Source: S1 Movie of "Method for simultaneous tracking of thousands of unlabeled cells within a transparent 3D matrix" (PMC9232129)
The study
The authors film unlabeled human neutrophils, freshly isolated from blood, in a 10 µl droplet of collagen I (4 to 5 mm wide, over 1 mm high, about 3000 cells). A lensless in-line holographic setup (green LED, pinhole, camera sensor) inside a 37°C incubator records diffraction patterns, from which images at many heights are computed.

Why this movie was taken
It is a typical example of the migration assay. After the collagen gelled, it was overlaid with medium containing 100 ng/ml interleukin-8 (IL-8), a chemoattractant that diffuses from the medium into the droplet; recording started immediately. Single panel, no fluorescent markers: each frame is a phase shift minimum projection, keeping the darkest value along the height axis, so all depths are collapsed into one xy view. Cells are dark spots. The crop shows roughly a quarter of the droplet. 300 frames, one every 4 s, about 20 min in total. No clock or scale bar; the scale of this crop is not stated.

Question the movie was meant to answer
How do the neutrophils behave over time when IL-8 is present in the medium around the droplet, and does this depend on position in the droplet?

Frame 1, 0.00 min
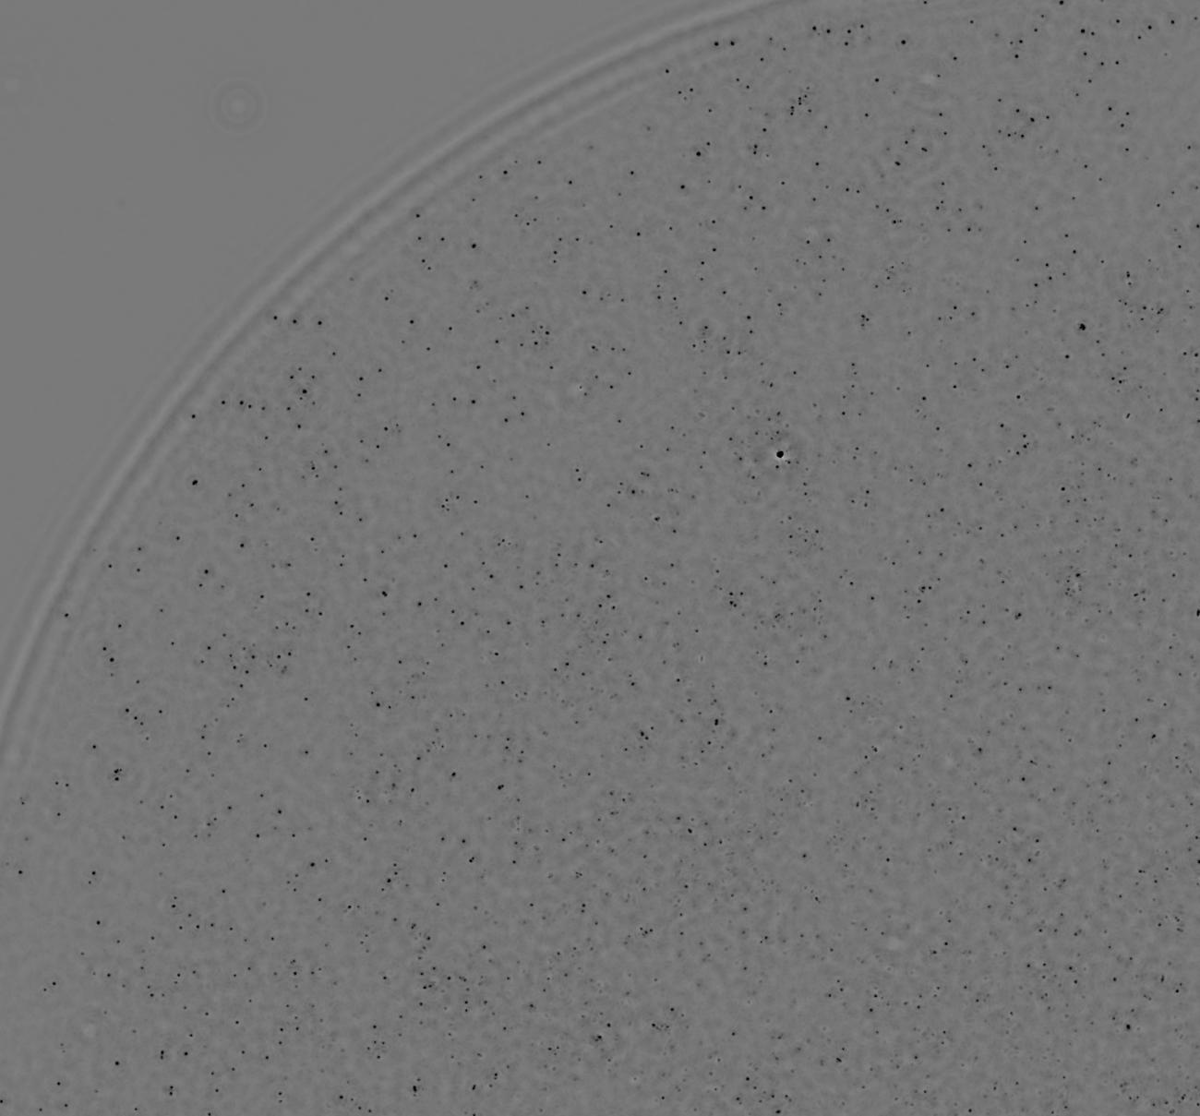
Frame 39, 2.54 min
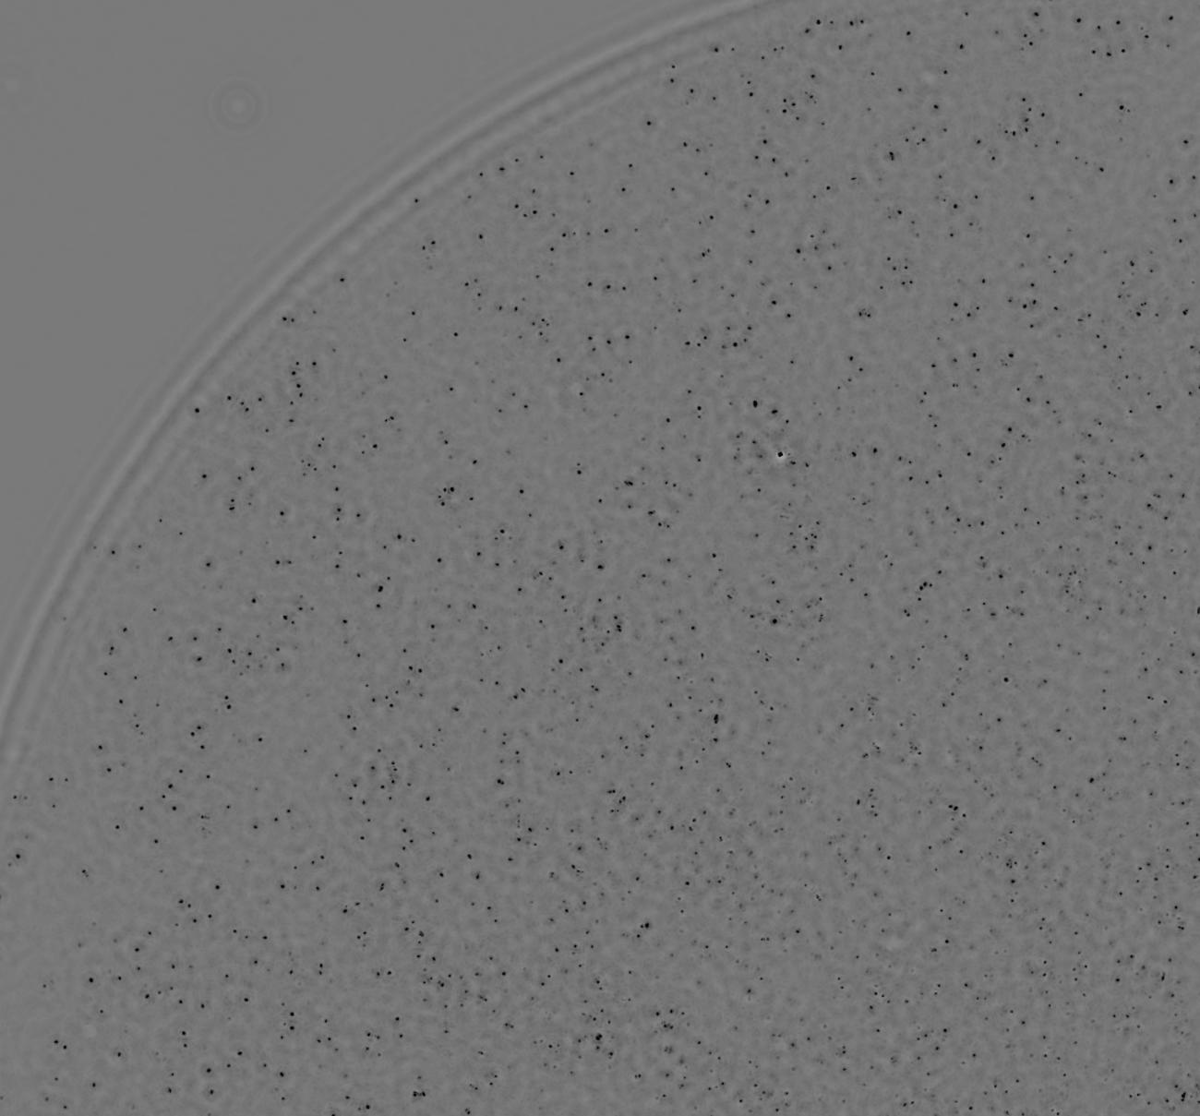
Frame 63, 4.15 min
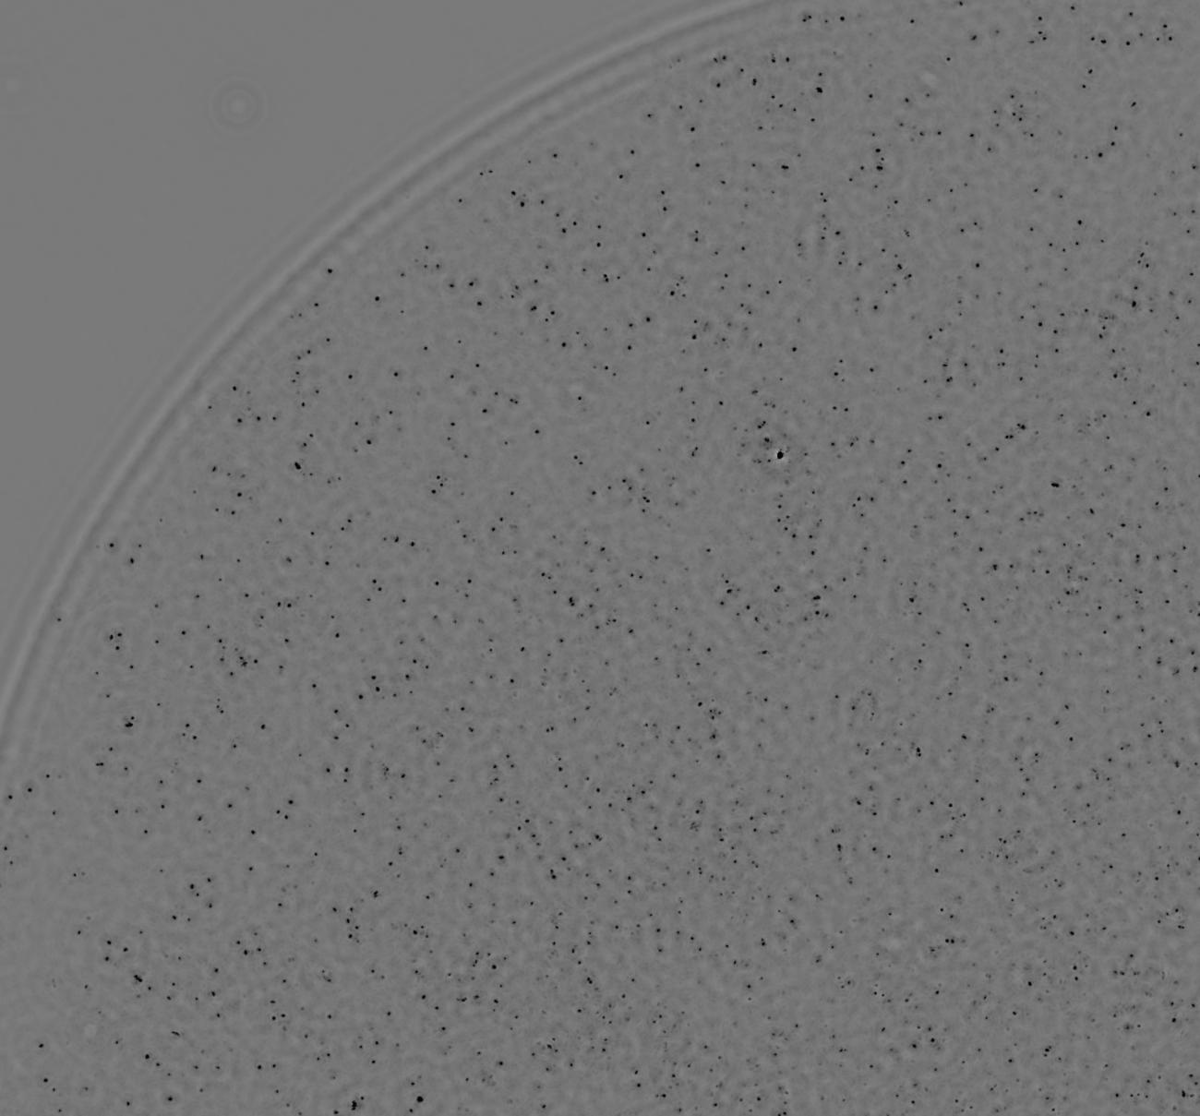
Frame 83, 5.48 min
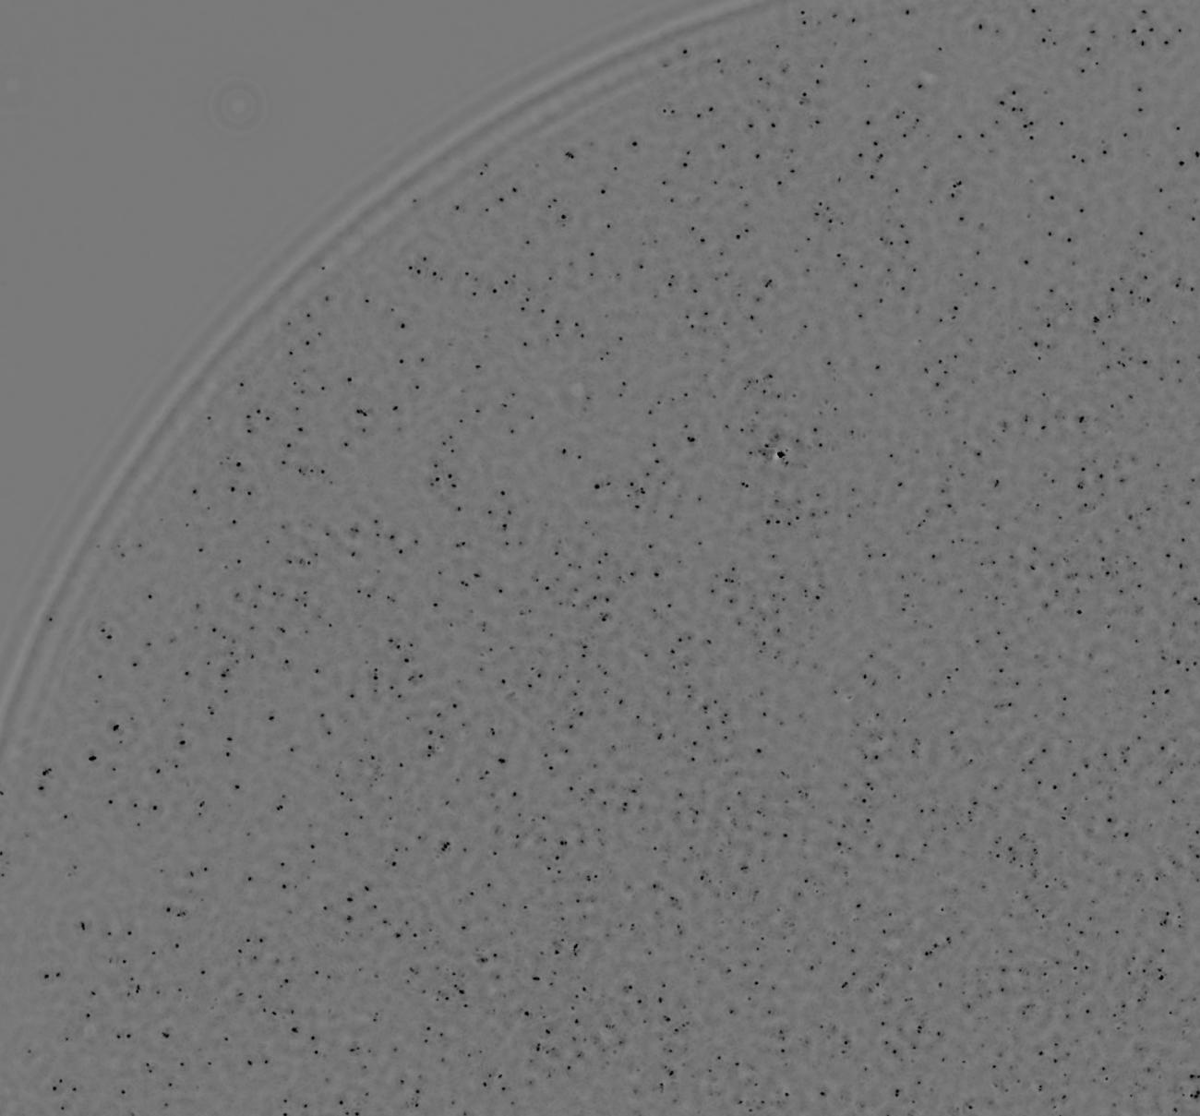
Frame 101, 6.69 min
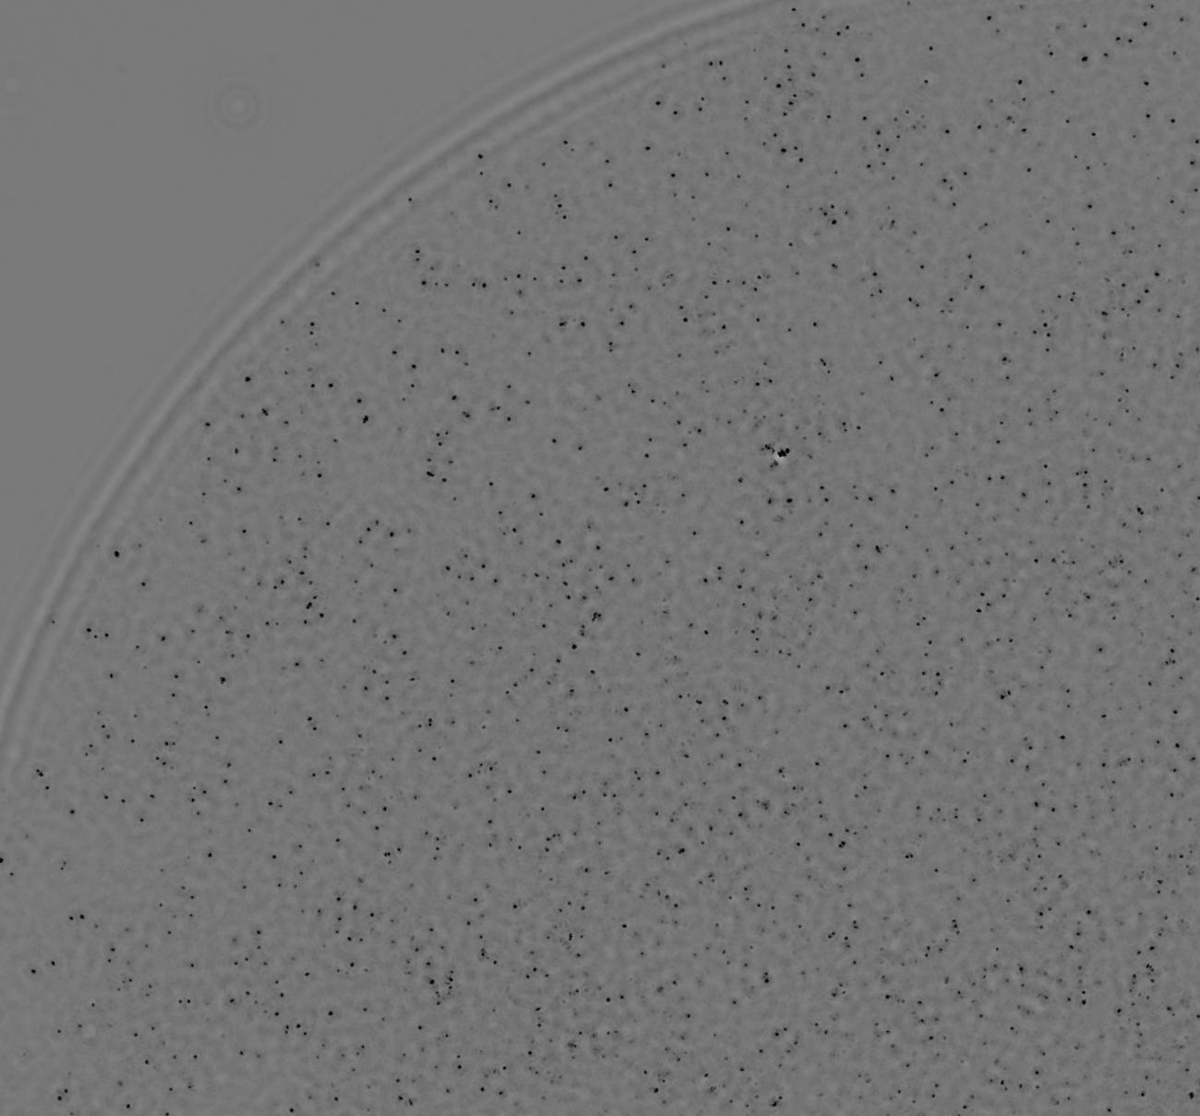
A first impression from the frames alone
Motility spreads inward at nearly constant speed, which sideways diffusion does not predict. Half the neutrophils crawl by about 1 min near the rim, 1.8 min some 0.8 mm inside, 2.7 min near 1 mm, 3.5 min near 1.5 mm and 4.7 min at the centre (tracking values from the notes, scaled to an assumed droplet radius). From 0.8 mm to the centre the front advances roughly 0.4 mm per minute without clear slowing. A sideways diffusion front should slow with the square root of time and, from 0.8 mm at 1.8 min, would need about 11 min to reach 2 mm. The simplest inference is entry of IL-8 through the dome's upper surface, so that onset follows depth below that surface. A relay, in which activated neutrophils release a secondary attractant such as leukotriene B4 that wakes their neighbours, would also give a constant-speed front and is not excluded by the absence of swarms. There is no IL-8-free control, so another medium component remains possible.

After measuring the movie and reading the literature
Neutrophils start rim-first; gel thickness likely explains it
In one dome of collagen covered with medium containing IL-8, white blood cells at the rim began crawling about four minutes before those at the centre, a delay that diffusion through the dome's curved roof can explain without a cell-to-cell relay, although the decisive depth and blocking tests could not be run.

The tests that would settle the cause could not be run. The movie has no depth, there is no second movie, and nothing was blocked or diluted. What follows is a measured pattern in one quarter of one droplet and an inference about its origin.

When IL-8 medium is added the neutrophils are nearly still. Start times rise without exception through 10 of 10 rings, from 2.1 min at the rim to 5.9 min at the centre. Both half-sectors agree, as does a tracking-free measure. For single cells the link with radius is moderate (Spearman -0.42, 699 cells), and 541 of 1,240 cells were lost before any onset was seen, mostly at the centre.

The claim of constant speed is only half right. The front covers the outer 0.9 mm at 0.88 mm/min and the inner 1.2 mm at 0.43 mm/min; the outer part was faster in 200 of 200 resamplings. Inside, it is steady within error.

The reader is right that sideways diffusion fails: with an IL-8-like diffusion coefficient it cannot reach the centre in time. Diffusion through the roof of a dome fits, but so does a constant-speed front. Timing alone does not choose. Three further facts favour the roof. Outward drift grows in proportion to radius out to 0.7 R. The spread of start times doubles towards the centre, where shallow and deep cells overlap. And the paper's Fig 3C shows cells climbing with IL-8 but not without.

Some results go the other way. The dome fit is smoother than the data, the simplest dome formula fits badly, drift falls again near the rim, and the model needs a two-minute lag. Neighbours within 50 um start slightly together (p about 0.008), which may be mislinking or a weak local signal. A full relay looks unlikely: parameters from human swarms suggest a wave more than ten times too slow, though they come from another assay.

The paper adds two things. Its IL-8-free controls barely move, so medium alone is insufficient. Yet with IL-8 already in the gel, the ramp still takes 8-10 min (Fig 4C), so IL-8 arrival is not the only clock.

All seven main figures were viewed; none plots onset by radius. The authors' reviewer reply names the dome shape as the reason speed by radius is hard to read. The core idea is theirs; the onset map and the fit are added. It is an ordinary result, useful as a caution against reading such fronts as signalling waves.

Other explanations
1) Relay by a secondary attractant such as LTB4, about 8% as main driver; not tested by blocking. FOR: timing fit equal (0.0568 vs 0.0564); onset residuals of neighbours 16-49 um apart correlate weakly (403 pairs, 0.118, null SD 0.05, p about 0.008), none at 98-157 um; mislinking could cause this. AGAINST: the front slows twofold; onset spread doubles inward, which a relay with fixed jitter does not predict; with parameters fitted to human neutrophil swarms (PMC7781602) I estimate about 0.5 um/s at ~3e5 cells/ml, versus about 7 um/s seen (method). That estimate carries over parameters from a different assay.
2) Sideways-only IL-8 diffusion from the rim, <2%: fails numerically. A small molecule with D 1000-2000 could fit (rms 0.0585-0.06), but the drop is submerged.
3) Another medium component or handling acting with IL-8, about 30% that it contributes. FOR: slow ramp with IL-8 already everywhere; rise from about 12 to 17 um/min with IL-8 only in the gel (Fig 4C). AGAINST sufficiency: IL-8-free controls stay near the noise floor (Figs 3C, 4A, 5C).
4) Warming, <5% for the spatial order: heat should cross a millimetre in seconds (established physics). Could add to the common lag.
5) Tracking artefact, <5%: tracking-free measure agrees. But 44% of starting tracks were lost before onset, most at the centre, so central spread and median are the weakest numbers.

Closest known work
Nearest: PMC9232129 (source, opened). Same droplet, same cells; its reviewer response already gives dome geometry as the reason speed by radius is hard to read. Left as new: the onset-by-radius map (10 rings), the twofold slowing, the radius-proportional outward drift, the inward widening of onset spread, and the numerical rejection of sideways-only entry.
PMC7781602 (opened in passages; human neutrophil swarming as diffusive relay). Same question, a space-time front read as diffusion or relay. Differs: 2D layer, zymosan target, convex front fitted by a relay at about 1.7 um/s; here a 3D dome, external reservoir, slowing front about 7 um/s inside.
PMC3526591 (opened in passages): human neutrophils in 3D collagen, IL-8 entering by diffusion, Fick's law and dextran tracer; no onset map in the passages read.
PMC3842966 (opened in passages): dextran diffusion coefficients used for D.
PMC7372224: seen in listing only, not opened.

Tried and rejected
Constant speed over the full radius: rejected (200 of 200 bootstraps). Sideways diffusion at IL-8-like D: rejected. t = t0 + A h^2 on ring medians: fitted as badly as a straight line (27.7 vs 27.5); lateral quadratic 12.6 and a free power law 4.9 (exponent 1.58) did better, so only the full cap simulation, not the closed-form dome rule, supports roof entry. First coarse dome grid had its spread capped at 1.6 min and scored worse than constant speed (0.0665 vs 0.0568); freeing it closed the gap. First lateral simulation crashed, redone in a check. Neighbour synchrony: weak below 25 px, not significant at 25-50 px (p 0.21) or 50-80 px (p 0.51). Outward velocity of the first minutes was dropped because the gel shifts then.

